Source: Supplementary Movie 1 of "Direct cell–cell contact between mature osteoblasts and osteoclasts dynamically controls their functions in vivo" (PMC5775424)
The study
The authors use intravital two-photon microscopy of the skull bone of anaesthetised mice to study how bone-forming mature osteoblasts and bone-resorbing mature osteoclasts are arranged and behave in the same tissue, in untreated mice and after parathyroid hormone treatment.

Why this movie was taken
It is the basic time-lapse of both cell types under control conditions (no hormone), in a female Col2.3-ECFP/TRAP-tdTomato reporter mouse. Cyan is ECFP in the cytosol of mature osteoblasts; red is tdTomato in the cytosol of mature osteoclasts; blue is second harmonic signal from bone tissue. It is a single panel showing one visual field of the inner bone surface next to the marrow, as a maximum-intensity projection of an image stack. White arrowheads mark osteoclasts chosen by the authors. According to the methods, stacks for this type of imaging were taken every 5 min. The printed clock runs from 0:00:00 to 8:00:00 (hours). Scale bar 100 µm.

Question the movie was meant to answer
How are osteoblasts and osteoclasts positioned relative to each other in living bone, and how do their positions and shapes behave over several hours?

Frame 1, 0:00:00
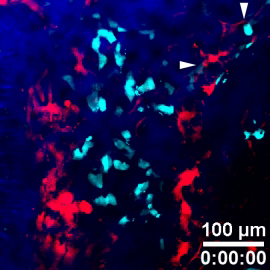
Living skull bone remodels at its inner surface through two cell types with opposing jobs. Mature osteoblasts, reported by Col2.3-driven ECFP, secrete the collagen-rich matrix that later mineralizes, while mature osteoclasts, reported by TRAP-tdTomato, dissolve bone with acid and proteases. Osteoclasts arise by fusion of blood-lineage precursors, and osteoblast-lineage cells help control that process through signals such as RANKL. Whether mature cells of the two types also meet directly in living bone is less clear, so this untreated mouse provides the baseline for their spacing, movement and shape.

At the start, the two populations share the surface but are largely segregated. Osteoblasts, mostly compact cells about 15–30 µm long, sit singly or in small groups in a central territory, with osteoclasts concentrated along both flanks. Near the arrowheads the types intermingle, and branched osteoclasts extend thin processes close to osteoblasts; because depth is projected, apparent contact is not proof of touching. Osteoclast form varies from massive and lobed to slender and branched, perhaps reflecting different activity states, though one frame cannot show who is resorbing. Second harmonic signal marks the collagen matrix, and its weak areas probably include marrow space. Osteoblast ECFP also varies, so faint cells may be less active or simply deeper.

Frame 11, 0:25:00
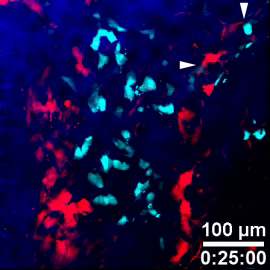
Osteoclasts are remodelling their outlines while staying at their sites, whereas osteoblasts hold their positions with only small changes in outline. Beside the horizontal arrowhead, the branched osteoclast gathers into a thicker, more continuous body over about 15 minutes, and several thin arms become shorter or fainter. Its neighbour at the vertical arrowhead keeps a process directed to the same osteoblast. On the opposite flank the change is larger: a lobed osteoclast that began with several long arms keeps only one distinct upward arm, and rounded lobes of the massive cluster become more angular without the cluster moving away.

This suggests cytoplasm being redistributed by local protrusion and retraction. In cultured osteoclasts, turnover of actin-rich podosomes drives such changes; that machinery is probably at work here, but it is not labelled. Small depth shifts could also alter faint arms in the projection. Osteoblasts are probably held by adhesion to matrix and neighbours, so the segregated territories persist. Neither resorption nor true contact can be judged from these shape changes.

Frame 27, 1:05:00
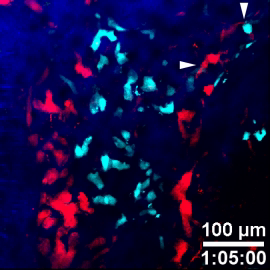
Osteoclasts keep reshaping locally, and one lobe of the massive flank cluster now draws away from its neighbours. The link to this lobe thins by about 0:50 and a dark gap opens by about 0:55, leaving a narrow, upright body beside an osteoblast that barely moves. Either two closely apposed osteoclasts are separating or one multinucleated cell is dividing its cytoplasm; osteoclast fission is known in culture and in RANKL-stimulated mice [PMC3349023, PMC7938889]. Cytosolic tdTomato shows no membranes or nuclei, and a thin bridge could escape detection, so I cannot choose.

At the horizontal arrowhead, the osteoclast rounds its body while a process lengthens toward faint osteoblasts, so retraction and extension coexist in one cell. The elongated osteoclast left of the upper osteoblasts gathers its cytoplasm at one end, leaving a thin tail, probably through rear contraction. Dim osteoclasts that sharpen or appear along the left flank may reflect a depth shift rather than recruitment.

Most osteoblasts make only minor outline changes, so the territories hold. The isolated osteoblast pair beyond the opposite flank is an exception: the thin ECFP bridge between its members is gone by about 0:45, leaving a clear gap.

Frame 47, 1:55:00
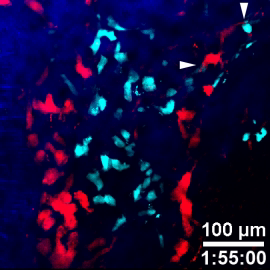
Over these 50 minutes osteoclasts mostly retract and consolidate, without leaving their sites. At the horizontal arrowhead, the osteoclast withdraws much of the process it had pointed toward faint osteoblasts, and its body becomes broader and more compact. That extension was therefore transient, more like probing than directed travel. Its neighbour at the vertical arrowhead slims but keeps its arm at the same osteoblast, so this close apposition outlasts the shape change; a thin arm also drops nearly to the other osteoclast. Whether either pair touches remains unresolved.

On the opposite flank, a slender osteoclast shortens from one end, and a small lobe beside a rounded osteoclast shrinks to a stub. The lobe that drew away from the massive cluster stays separated but does not migrate off, which makes a brief fluctuation less likely but still does not establish fission. Local actomyosin contraction and adhesion turnover probably drive these retractions.

Osteoblasts stay in place, but one of them reshapes strongly. The bright osteoblast at the edge of the central territory, facing the arrowhead-side osteoclasts, swings its long axis by about 30° while its centre moves only about 2 µm. It is probably extending one end and withdrawing the other around a fixed attachment, so being anchored does not make an osteoblast rigid.

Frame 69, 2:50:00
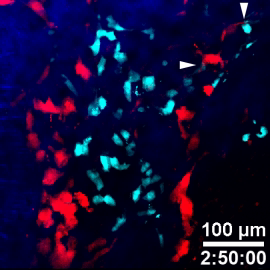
Osteoclasts keep exchanging one protrusion for another while their bodies stay put, so their motility here goes into probing rather than travel. At the horizontal arrowhead, the osteoclast loses most of its remaining process beside the faint osteoblasts and develops a clearer arm on its upper side, leading away from them. The neighbouring osteoclast shortens the thin arm it had dropped toward this cell into a blunt stub, so that approach was transient. A second osteoclast process, which lay on the far side of the vertical-arrowhead osteoblast, shrinks away by about 2:45, while the arm on the near side persists. One process lost and one kept at the same osteoblast hints at a stabilized adhesion, though contact is unproven.

On the left flank, a lobed osteoclast gradually flattens its upward peak, and an osteoclast above the massive cluster shortens a small side arm, probably through local actin turnover and contraction. The lobe that left the massive cluster broadens, narrowing the gap; renewed apposition therefore remains possible, and fission unestablished.

The isolated osteoblast pair keeps parting. One member reshapes into a hook, and the two centres now lie about 28 µm apart, compared with 19 µm at the start, so these osteoblasts are less firmly held than those of the central territory.

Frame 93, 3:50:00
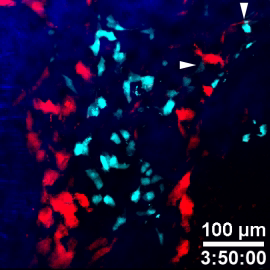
Osteoclasts keep reallocating cytoplasm among their processes without changing sites. At the horizontal arrowhead, the arm that leads away from the faint osteoblasts thickens into a continuous extension while the body becomes slimmer, as if cytoplasm is moving into it, so this protrusion is better sustained than the earlier one. The neighbour at the vertical arrowhead thins to little more than a strand, which now overlaps the edge of its osteoblast instead of stopping beside it. The process has probably advanced along or over the osteoblast, but a projection cannot show which, or whether they touch.

On the left flank, a slender osteoclast sends a thin tail toward the elongated cell beyond it, while the lobed cell nearby flattens further. The lobe that left the massive cluster remains separated by a narrow gap; it has not visibly rejoined.

One small osteoblast in the central territory has been fading since the start and has now lost roughly three-quarters of its ECFP, although a faint neighbour stays as bright as before. It may be leaving the imaged depth, losing reporter expression or dying; ECFP alone cannot say. Elsewhere osteoblasts adjust locally: the adjoining pair near the massive cluster parts by a few micrometres, and a faint upper cell comes to bridge its brighter neighbour.

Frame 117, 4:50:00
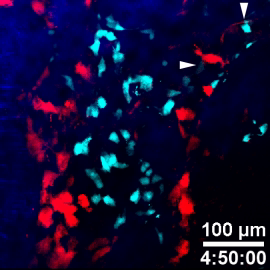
Osteoclasts continue to redistribute cytoplasm within fixed sites, now mostly along the left flank. There, a rounded osteoclast spreads toward the massive cluster and becomes an elongated, concave body by about 4:20. Farther up the same flank, two bodies that were separate at 2:10 become continuous. That could be fusion, a cytoplasmic extension or simple apposition; cytosolic tdTomato cannot distinguish them. The slender osteoclast's tail, by contrast, shortens and breaks up.

The lobe that left the massive cluster contracts into a compact body and its gap widens, so the renewed apposition I considered earlier is not happening for now. Prolonged separation fits fission better than a passing fluctuation, but two cells pulling apart would look the same.

At the horizontal arrowhead the sustained arm persists with little change. The neighbour's strand still lies across the edge of its osteoblast, and a faint signal begins to appear just beyond that cell, so the osteoblast may not be where the process ends.

The small fading osteoblast drops almost to background, alone among its neighbours. Other central osteoblasts adjust their edges: one pair closes its narrow gap and a spindle-shaped cell shortens, without either group relocating.

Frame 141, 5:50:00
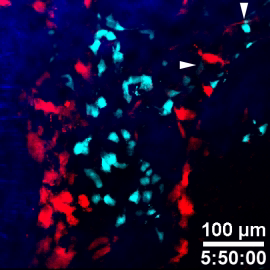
Osteoclasts now trade connections on both flanks, probably through local contraction and protrusion. On the left, the column of cytoplasm beside the massive cluster narrows at its waist from about 5:20 and parts into two compact bodies by 5:50, so that column was either a temporary extension or two apposed cells. The osteoclast above slims and sends a narrow extension down toward the upper of these bodies. The pair that joined farther up the flank, by contrast, stays continuous, so fusion remains possible there.

On the opposite flank, a slender arm separates from the osteoclast facing the central territory at about 5:05, leaving a dark gap, and a lower osteoclast pushes out a process about 15 µm longer, mostly within a few minutes around 5:10.

At the vertical arrowhead, the osteoclast loses the far end of its curved strand between about 5:00 and 5:45. At the other end, tdTomato now shows clearly beyond the osteoblast, in line with the strand. The process may run past this cell, or a second osteoclast may lie there, so a stable anchor at the osteoblast is only one possible reading. At the horizontal arrowhead, the sustained arm finally thins and shortens, so even long-lived protrusions are reversible. Osteoblasts stay in place, and one faint cell curves more strongly.

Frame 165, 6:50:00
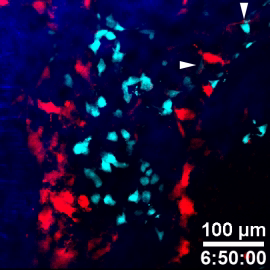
The massive osteoclast cluster now withdraws one of its own extensions. Its thick lower foot tapers to a point by about 6:10, then shortens steadily until only a small remnant remains at 6:50, while the main mass stays put. Local contraction with loss of adhesion at the tip would produce this. Just below the foot, another osteoclast breaks up into small pieces and loses about a third of its bright area. Fission, death or a move out of the imaged depth could each give this picture. The lobe that separated earlier remains compact and apart, still beside its osteoblast.

Above the cluster, the two bodies of the former column stay parted, but the upper one spreads into a wedge toward the osteoclast above it, and a thin bridge joins these two from about 6:00. One cell can thus lose one connection and gain another, which fits changing extensions better than stable fusion, although depth projection could mimic a bridge. Farther up, an elongated osteoclast draws in its outer end and a faint rod gathers into a triangle.

Both arrowhead osteoclasts change little, and the strand still crosses the edge of its osteoblast. The faint, curved osteoblast becomes a compact oval, so its stronger bend was temporary; the osteoblasts otherwise keep their places.

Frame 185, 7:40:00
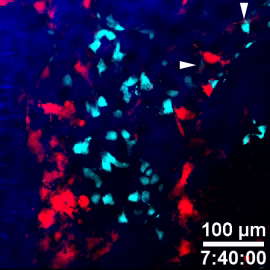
Osteoclasts now mostly gather in their cytoplasm, again without leaving their sites. The massive cluster completes the withdrawal of its foot and becomes a rounder mass with a scalloped edge, but it does not recover all of it: the last neck breaks at about 7:10 and leaves a separate piece about 6 µm across, which fades over the next half hour. A retracting cell can shed such a fragment when its tip stays stuck. The body below the cluster rounds up too. This probably reflects cortical contraction with loss of peripheral adhesion; rounding alone does not show that resorption has stopped.

Above the cluster, a slender osteoclast shortens into a small compact body, mostly between 7:05 and 7:15, so retraction can be quick. The wedge-shaped body and the osteoclast above it become more firmly continuous, although fusion is still unproven. Farther up, the elongated osteoclast holds its outer end until about 7:30 and then draws it in by some 7 µm. All three signals shift together around then, so a small depth change may contribute.

At the vertical arrowhead, the far part of the strand is faint, yet it still crosses the osteoblast's edge. In the central arc, an osteoblast edge pulls back, opening a small gap from its neighbour. Both cell bodies stay in place, so the territories persist.

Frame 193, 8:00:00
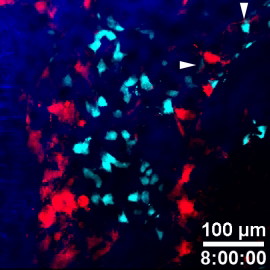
Osteoclasts end the recording as they spent it, redistributing cytoplasm within fixed sites. Over these 20 minutes the elongated osteoclast on the left flank draws its outer end in by about 10 µm, leaving a speck near its former tip, while its inner part stays in place and fills out, as expected if contraction pushes cytoplasm toward an anchored end. The collagen signal is also brightening, so a depth shift may add to this. The massive cluster stays rounded; the body below it now abuts it broadly, and the lobe that left it earlier closes its gap again in the projection. Fusion cannot be inferred from either. At the vertical arrowhead, the strand still crosses its osteoblast's edge, and the signal beyond that cell is clear.

Across eight hours without hormone, then, the cell types keep largely separate territories with a few close appositions, some lasting and others transient. Most osteoblast bodies stay within about 5–6 µm, probably held by matrix and neighbour adhesions, but one turned about a quarter turn, an isolated pair drew apart and one small cell faded from view. Osteoclasts probe without migrating. Whether appositions carry signals, or which osteoclasts resorb bone, remains untested here.

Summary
Bone remodelling pairs matrix-making osteoblasts with bone-dissolving osteoclasts. In this untreated mouse, ECFP-positive osteoblasts hold a central territory while most tdTomato-positive osteoclasts line its flanks, an arrangement that persists from 0:00 to 8:00. Most osteoblast bodies stay within about 5–6 µm. Exceptions are one that turns about a quarter turn, an isolated pair whose centres part from about 19 to 31 µm by 3:50, and a small cell whose ECFP fades out by 5:00. Osteoclasts keep their sites but continually redistribute cytoplasm. At the horizontal arrowhead, a branched osteoclast becomes compact by 1:55, builds a different arm by 3:50 and loses most of it by the end. At the vertical arrowhead, the osteoclast thins to a strand that meets its osteoblast, overlaps its edge from about 3:00 and is in line with signal beyond that cell from about 5:00. A lobe separates from the massive flank cluster around 0:55, is clearly apart at 4:50–5:50 and closes its gap in the projection by 8:00. The cluster withdraws its foot from about 6:00 and leaves a small piece behind at 7:10. Actin turnover and contraction probably drive osteoclast reshaping, and adhesion probably holds both cell types in place. Neither is labelled. The collagen signal dims until about 6:00 and then recovers, so depth shifts may exaggerate some changes.

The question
Partly answered. In this field, mature osteoblasts and osteoclasts occupy largely separate territories, with a few close appositions where they meet; 0:00, 3:50 and 8:00 show this stability. Behaviour over hours is clear: both types remain in place, but osteoclasts change shape more, as comparing 0:00, 1:55 and 3:50 at the horizontal arrowhead shows. Some appositions last, notably at the vertical arrowhead, whereas other processes come and go, including a second one beside that same osteoblast that is gone by 2:45. True contact is not established, because the projection merges depths and membranes are unlabelled. One field cannot show how typical this is, and the movie does not test signalling or resorption.

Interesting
1. The lobe that separates near 0:55 could be an osteoclast fission product or a neighbouring cell pulling away. Osteoclasts that have divided can return and fuse again in culture [PMC3349023], and fission followed by fusion occurs in RANKL-stimulated mice [PMC7938889]. Here the lobe nears the cluster again by 8:00, and two bodies higher on the flank become continuous by 4:50 and stay so. The shape changes are clear, their cause uncertain. Membrane and nuclear reporters, or mosaic multicolour labelling, imaged in three dimensions could decide.

2. Some appositions seem selectively retained. Besides the vertical-arrowhead pair, the compact osteoclast below the horizontal arrowhead lies within about 2 µm of its osteoblast throughout, and the osteoclast at the right edge of the central territory narrows its gap from about 9 to 3 µm as its osteoblast turns. Adhesion or local signalling could hold such pairs, or they may simply be crowded. I am moderately sure of the proximity, unsure of contact. Three-dimensional colocalization, which another control movie from this study shows at a few small sites, electron microscopy and contact-dependent reporters would test this.

3. Small ECFP-positive specks remain beside the upper central osteoblasts for eight hours. They could be cell fragments, large vesicles or tips of deeper processes. Small osteoblast vesicles seen in such mice measure 0.26–1 µm and can be taken up within about 20 minutes [PMC8873258], so persistent specks several micrometres across fit them poorly. Their persistence is clear, their identity speculative. Membrane, vesicle and cell-death markers would help.

